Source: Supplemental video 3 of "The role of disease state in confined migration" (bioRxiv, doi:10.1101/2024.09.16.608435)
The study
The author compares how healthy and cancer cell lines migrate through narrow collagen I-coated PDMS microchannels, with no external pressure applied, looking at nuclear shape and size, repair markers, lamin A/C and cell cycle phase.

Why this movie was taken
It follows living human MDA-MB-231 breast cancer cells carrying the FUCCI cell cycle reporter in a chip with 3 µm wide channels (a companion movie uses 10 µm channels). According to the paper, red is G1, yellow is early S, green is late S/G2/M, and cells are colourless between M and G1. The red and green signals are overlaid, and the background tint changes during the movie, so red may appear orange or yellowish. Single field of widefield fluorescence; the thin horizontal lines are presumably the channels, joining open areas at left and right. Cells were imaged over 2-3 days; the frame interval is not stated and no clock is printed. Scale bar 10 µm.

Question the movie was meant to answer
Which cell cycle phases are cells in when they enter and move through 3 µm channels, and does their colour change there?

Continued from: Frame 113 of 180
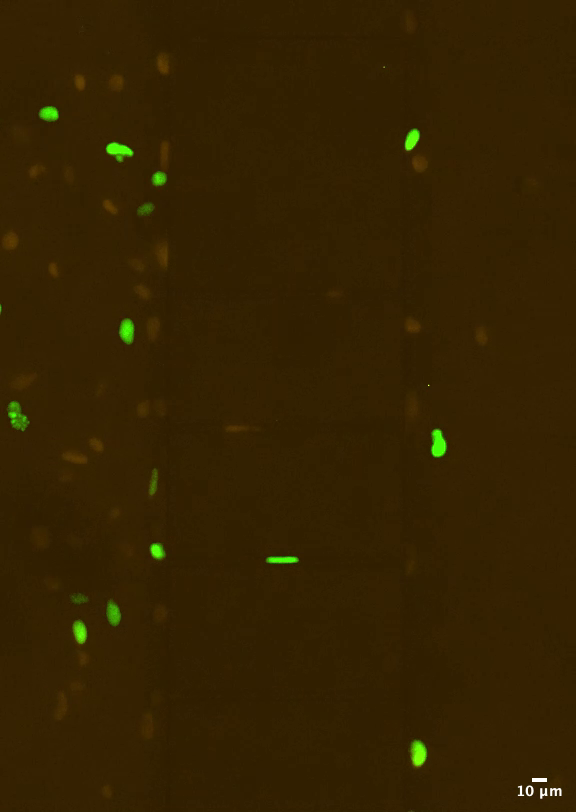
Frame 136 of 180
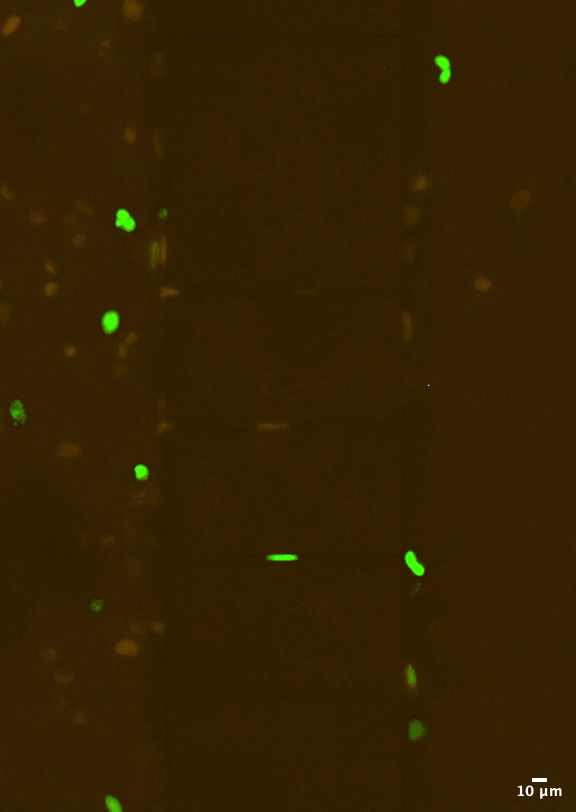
Passage has nearly stopped: no cell crosses, and no new nucleus stays inside a channel. The fourth-channel late S/G2/M nucleus has stalled mid-channel, with no net movement and the same 20 µm length and reporter. Fully deformed nuclei travelled well before, so lost polarity or traction is a likelier cause than squeezing. A late S/G2/M cell from the sparse side crawls to that exit and bends its nucleus there, but arrives long after the stall began, so it cannot have started it.

Cells with G1 signal diverge again. The third-channel resident advances about 20 µm, slowly and steadily, while the second's backs up about 17 µm and its already weak G1 signal roughly halves without late S/G2/M signal appearing. A follower enters behind it, then withdraws to the mouth. The late S/G2/M cell at the fourth entrance leaves along the wall, although the first and fifth channels are empty.

The clumped nucleus stays in place, undivided and dimmer, which fits death or failed mitosis better than normal division. No channel nucleus clearly switches reporter.

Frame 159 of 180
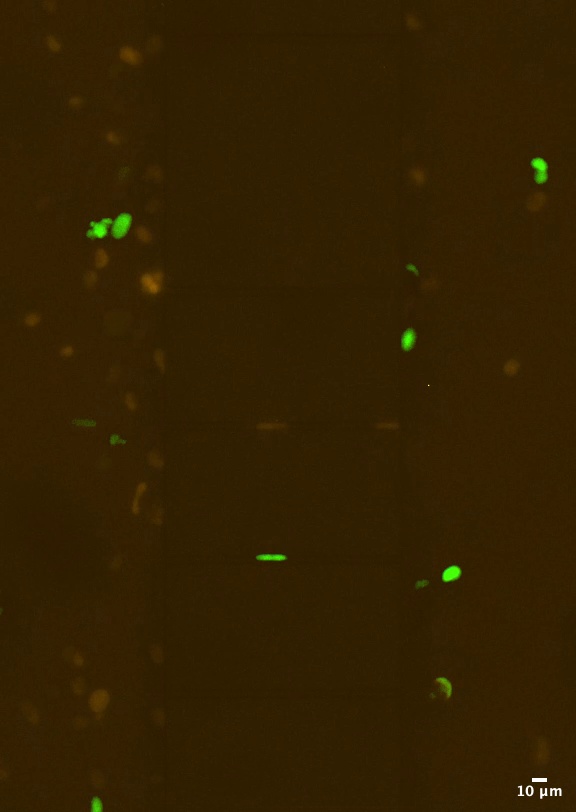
Cells with G1 signal again enter 3 µm channels from the sparse side. One crawls along the exit wall to the third channel, threads its nucleus just inside, then stalls. The resident there, also with G1 signal, had stopped beforehand about 75 µm away, so the newcomer did not start that stall. In the fourth channel, the late S/G2/M nucleus drifts back about 7 µm at unchanged length, so traction or polarity still seems limiting.

The second channel now looks empty. Its resident, apparently inside since the start, loses its last G1 signal mid-channel without approaching either opening or gaining late S/G2/M signal. Death, reporter turnover or dimming below detection could explain this. Its follower withdrew and became a bright cluster at the mouth, through rounding or overlapping nuclei.

Outside, a late S/G2/M cell crawls about 240 µm along the exit wall, passing the fourth and third exits without entering. In the crowded chamber, a lobed late S/G2/M nucleus breaks into irregular pieces, probably dying. The cell that left the fourth entrance dims and turns ragged; its dim neighbour arrived separately, so this is not a visible division. No channel nucleus clearly switches reporter.

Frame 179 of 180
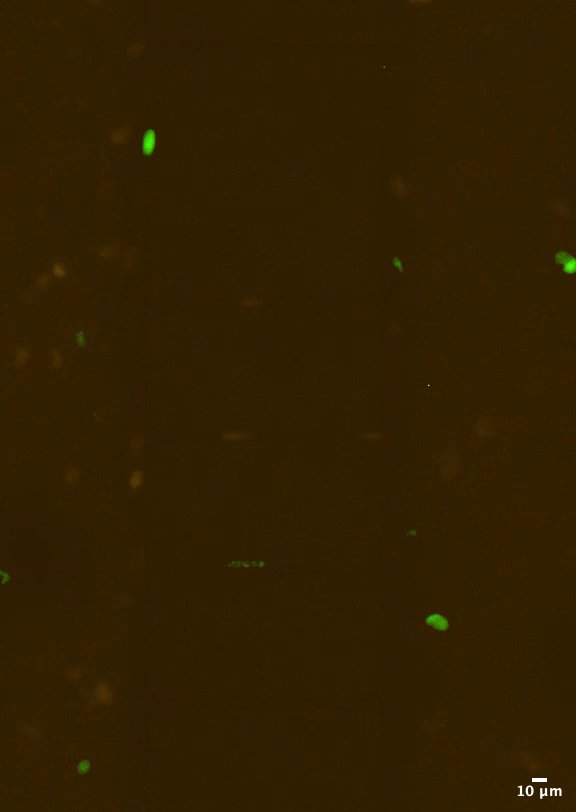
The late S/G2/M cell stalled in the fourth channel is losing its reporter inside confinement. Its nucleus slips back about 5 µm overall and fades by over a third by frame 174, then within a few frames becomes dim, patchy and about 25 µm long. Geminin-type degradation at mitotic exit would cause loss, but the fragments and absence of division or new G1 signal fit death or failed mitosis at least as well. The break-up precedes the final field-wide dimming. The unconfined clumped nucleus also loses its signal abruptly, so confinement need not be the cause.

A cell with G1 signal, probably from the second mouth's cluster, enters that channel and reaches about 70 µm inside, so G1 or early S entry continues. In the third, the resident slips back about 12 µm while the sparse-side newcomer stays put.

The late S/G2/M crawler keeps moving, nearly 200 µm further along the exit wall, past a small ragged body near the second exit. Its reporter falls steadily until undetectable, with no daughter or G1 signal seen, so motility persists during reporter loss.

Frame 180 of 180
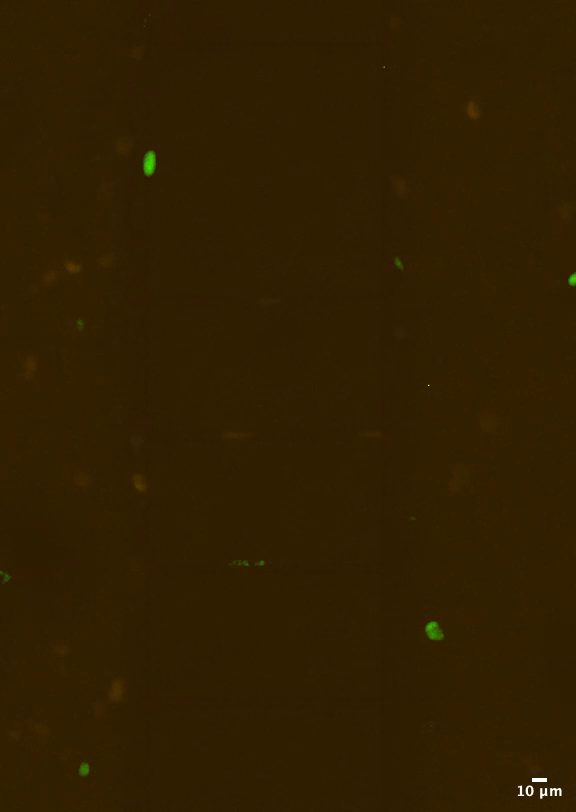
The late S/G2/M cell in the fourth channel now looks more like a dying cell than one leaving mitosis. Its remaining reporter stays in place but gains a gap, leaving one piece apart toward the exit. Degradation alone should fade a nucleus more evenly, and neither daughters nor G1 signal appear. Reporter loss still does not prove death.

The second-channel cell keeps its G1 or early S state and advances about 12 µm as a thin rod, while both nuclei in the third hold still. Confined motility therefore continues, cell by cell, to the end. Outside, the bright late S/G2/M nucleus slides about 14 µm along the entry wall without entering. On the exit wall, the small ragged body that the crawler had passed stays put and dims further, while the crawler itself is no longer detectable.

Across the movie, both reporter groups enter and cross 3 µm channels. S-phase progression inside is likely in some cells, but no confined cell visibly divides and returns to G1.

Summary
These cancer cells cross 3 µm channels one at a time: the nucleus is squeezed to channel width, carried along as a rod, and recovers a compact shape on exit. Forces and adhesions are unlabelled, so their roles are inferred. With no clock, I give frame numbers; the whole movie covers 2-3 days.

At frame 1, four of five channels are occupied. The fifth-channel G1 or early S nucleus enters at frames 4-6, then travels at nearly constant length. The late S/G2/M cell in the first channel stalls around frame 9 and exits by frame 21. The third-channel cell retreats through frame 16, then turns and exits by frame 26. Cells with both reporter types complete crossings by frame 67, and cells already enter from the sparse side. Passage nearly stops by frame 136, although entries with G1 signal continue. The second-channel resident apparently stays inside from frame 1 to 136 without crossing, then its G1 signal disappears mid-channel. From about frame 176, the late S/G2/M nucleus stalled in the fourth channel dims and fragments.

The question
The movie answers partly. Both reporter groups enter and move through 3 µm channels. G1 or early S entries appear at frames 4-6, and late S/G2/M entries between frames 21 and 44, 67 and 90 (from the sparse side), and 90 and 113. One late S/G2/M cell completes entry and exit by frame 67 without changing reporter. The movie cannot rank phases by efficiency, because G1 is not cleanly separable from early S, colourless cells are missed, and few cells were followed.

Colour does change in some confined cells. The clearest is a sparse-side entrant in the second channel: near frames 82-89 it gains late S/G2/M signal while still squeezed and keeps its G1 reporter, as expected on entering S phase [early S cells of this line show both, PMC5997297]. The fourth-channel nucleus (frames 21-44) also gains late S/G2/M signal. The third-channel cell only appears to switch by frame 21: G1 signal fades across the field early on, and this cell leaves with both reporters. Reporter loss and break-up at frames 176-180 look more like death, and no confined cell visibly divides.

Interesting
1. Entry may be limited by commitment as well as squeezing. A late S/G2/M nucleus waits at the empty fourth channel (frame 67), withdraws (90), then probably enters (by 113). Confidence is moderate because identity is inferred. Tracking nuclei with an actin or myosin reporter, and altering lamin A/C or contractility, would separate polarity from stiffness.

2. Direction remains reversible inside. The third-channel nucleus retreats about 50 µm, then exits forward (frames 6-26). A sparse-side entrant in the second channel turns about 55 µm inside and leaves by the same opening (65-90). Reversal itself is clear, but its cause is unknown. Imaging Rac or Rho activity and both cell ends could distinguish repolarisation from rear pulling, and channels with and without chemical gradients would test guidance.

3. Late S/G2/M nuclei break up both inside (frames 176-180) and outside (113, 159) channels. This may be death or failed mitosis, perhaps from culture or imaging stress. Fragmentation is clear but its cause is uncertain. Histone and caspase reporters, with unconfined and low-light controls, would test this.

